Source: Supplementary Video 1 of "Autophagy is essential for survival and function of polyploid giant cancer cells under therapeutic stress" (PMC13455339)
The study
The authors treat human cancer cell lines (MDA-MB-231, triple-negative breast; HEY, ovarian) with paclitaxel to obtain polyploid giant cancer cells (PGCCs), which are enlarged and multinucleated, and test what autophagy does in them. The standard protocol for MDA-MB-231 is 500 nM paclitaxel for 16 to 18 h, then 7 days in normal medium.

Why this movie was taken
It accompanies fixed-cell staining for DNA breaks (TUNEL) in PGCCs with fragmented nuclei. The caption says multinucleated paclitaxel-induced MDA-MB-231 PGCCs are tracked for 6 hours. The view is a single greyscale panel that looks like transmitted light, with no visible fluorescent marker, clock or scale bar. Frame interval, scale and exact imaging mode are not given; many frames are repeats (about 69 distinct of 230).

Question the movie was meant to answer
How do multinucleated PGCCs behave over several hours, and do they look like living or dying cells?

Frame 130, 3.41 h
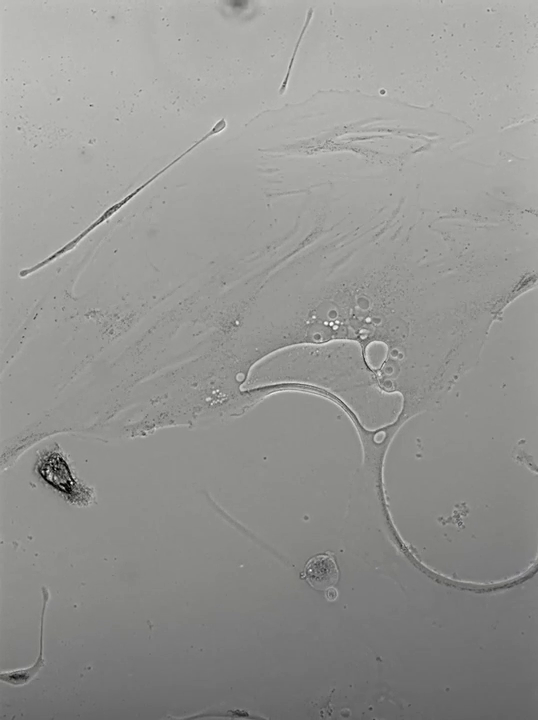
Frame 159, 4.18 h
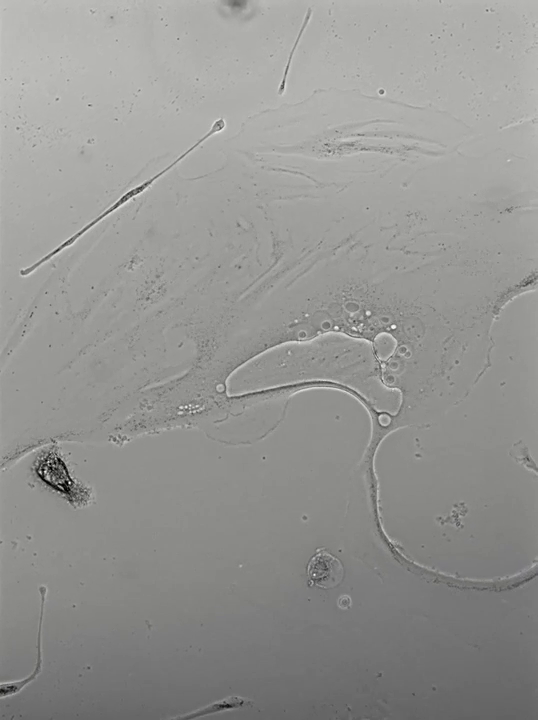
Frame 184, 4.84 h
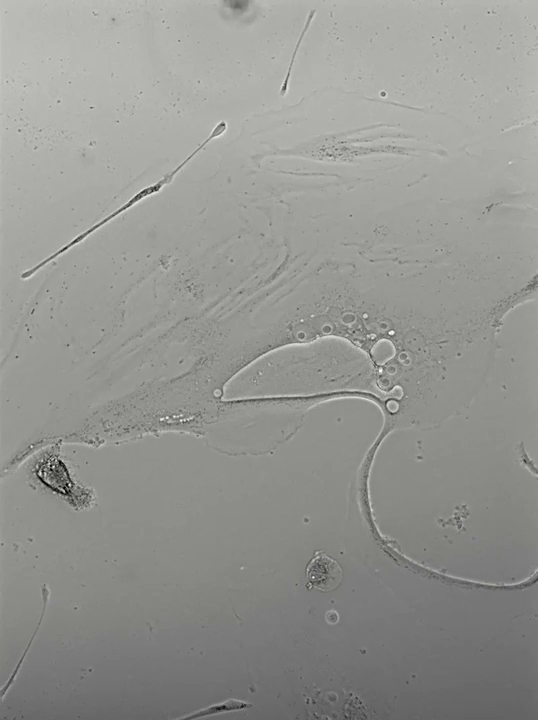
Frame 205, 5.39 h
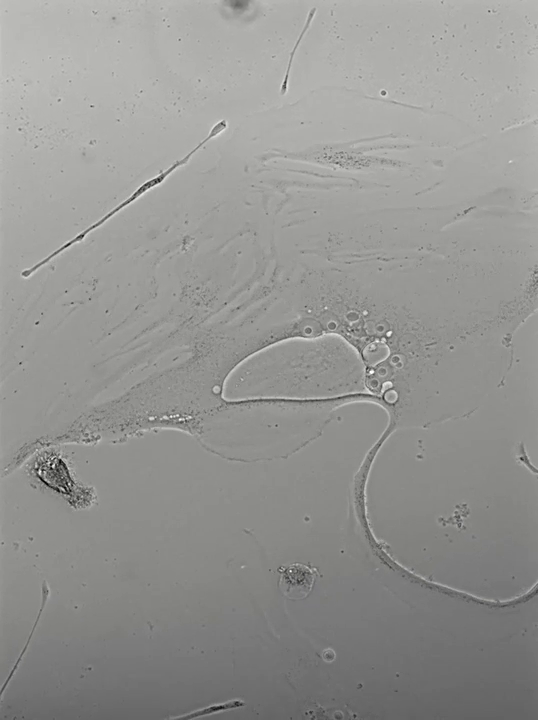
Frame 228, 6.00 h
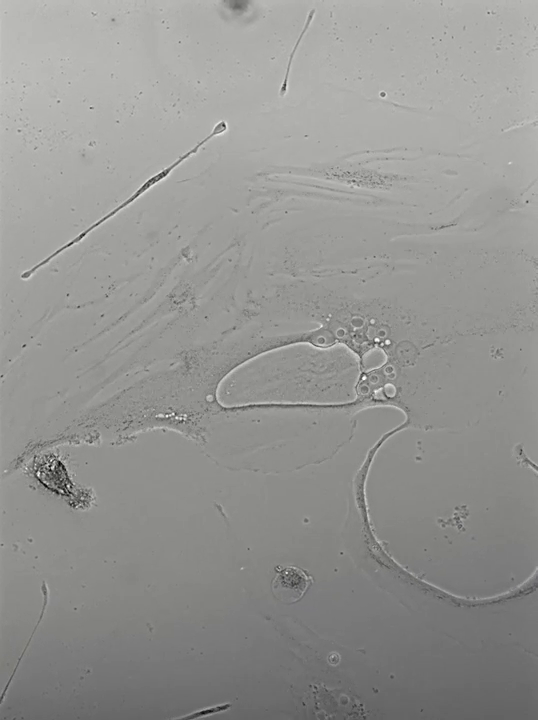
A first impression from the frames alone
The huge space pinches off its end knob, leaving a separate compartment while the main chamber stays intact. Seen: the far lobe narrows to a knob on a neck (4.84 h), the neck closes to a V as a nucleus-like compartment presses beside it (about 5.23 h), and by 6.00 h cytoplasm and a nucleus-like compartment lie between the main chamber and a small angular remnant. The main chamber's blunt corner recoils afterwards without bursting. Inference: a membrane-bound giant vacuole may be cut by cytoplasmic or cortical squeezing, with small nuclei acting as wedges. Division of such a large compartment is not explained by the background, which concerns nuclear fragments and autophagy. Cytoplasm bridging across a through-hole would look similar.

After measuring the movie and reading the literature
Giant cell's huge vacuole loses a small end-piece
In one drug-induced giant cancer cell, a very large, apparently fluid-filled space draws in one end, thins to a neck and leaves behind a small, visibly separate bubble of about 1% of its area, without bursting.

One event in one cell. No label, stack or inhibitor is available, so membrane scission, its cause and the nature of the space remain untested.

A paclitaxel-induced giant breast cancer cell carries one enormous smooth-walled space surrounded by small vacuoles and small round bodies with a dark core. The first reader saw its tail end pinch off, and the visible event is real. The movie has about 64-69 distinct images, no splices and a few pixels of drift. Over roughly an hour the tail lobe shrinks from a bulb to a knob on a narrowing neck. The upper wall then comes down as a V, and cytoplasm with one cored body fills the gap. The brightest link from chamber to knob measures 145 to 170 until 5.13 h and 141 or less from 5.24 h, the level of cytoplasm. A single neighbouring vacuole that was always separate reads 123-139. The test is weak where the neck is wide, and a second method still joins the two at 5.24 h, so separation is placed at 5.13-5.34 h.

The remnant is about 80-95 px2 beside a chamber of about 7,400-7,500 px2, roughly 1%. Chamber area could be measured only in some frames; it is similar at start and end, with a spread of about 10%. Its tip recoils 21 px after separation. Most of the lobe withdrew before the neck closed, so this is loss of a small end-piece rather than division of the space.

Is it a closed vacuole? Its interior is several times more textured than clean substrate at two early frames and its features shift, while 4 of 5 substrate tracks stay put. But later contrast is smaller, one debris-containing background box is as textured as the interior, and several interior tracks are poor. A through-hole is unlikely; a fluid pocket under the cell is not excluded. The cored body sits at the closing neck but may simply move into vacated room.

None of the three other movies can test repetition. The paper uses this movie only to say the cells are alive. Figs 1, 4, 6 and 7 and the supplement legends, all opened, do not report the event; other figures and supplementary PDFs were not opened.

Breakup of a giant vacuole into smaller ones is already documented by bright-field time-lapse in re-attached MCF-10A cells (PMC11542918). What remains new is a single instance in a polyploid giant cancer cell whose main chamber persists.

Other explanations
1. Withdrawal with incomplete scission, a thin or out-of-focus connection remaining: 15%. For: most of the lobe flowed back before closure; one method still joins the two at frame 200. Against: remnant area steady at about 80-95 px2 for 0.65 h while the chamber tip recoils.

2. Fluid pocket under the cell, or cup open above, partitioned by cytoplasm: 12%. For: one focal plane; it would show the same texture and motion. Against: nothing decisive.

3. Through-hole bridged by cytoplasm: 7%. For: bright rim like the outer cell edge; one background box as textured as the interior. Against: clean substrate is much smoother at frames 131 and 160, and interior features move.

4. Image artefact: about 1%. Against: progressive over more than 10 distinct frames.

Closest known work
Nearest opened: PMC11542918 (passages). Giant unilocular vacuoles form in detached MCF-10A cells with disrupted actin; after re-attachment, time-lapse bright field shows 'gradual breakup of the GUVac into smaller vacuoles', then elimination (Fig 5J). Same: one giant vacuole divides in a living adherent human breast cell. Different: non-cancer line and latrunculin washout, with the vacuole being eliminated. What is left as new: one instance in a paclitaxel giant cancer cell, losing about 1% while the main chamber persists to the end of the movie.

PMC10669708 (passages): drug-induced senescent MCF7 cells keep large empty-looking vacuoles 12-15 h, then shrink them. No pinching in the passages read. Its reference list names 'MTOR Regulates Phagosome and Entotic Vacuole Fission' (title only, not opened).

PMC10803372 (passages): drug-induced vacuoles resolve after washout, attributed to endolysosome fission. PMC9944300 (passages): model of giant-vacuole growth and collapse. Abstract only: PMC12453208 (scission of parasite vacuoles), PMC5490010 (through-cell tunnels).

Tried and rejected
- Hole over bare substrate: made less likely, not excluded. My first interior box overlapped the bright rim and was replaced.
- Chamber area in every frame: failed because the rim is broken in many frames.
- Interior speck tracks: mixed quality, some follow the rim, not used alone.
- 'Division of the space' as a major event: scaled down to loss of an end-piece of about 1%.
- Cutting time of exactly 5.24 h: widened because the two methods disagree at frame 200.
- Searches for actomyosin constriction of vacuoles and giant vacuoles in PGCCs: no direct match among the listed hits.

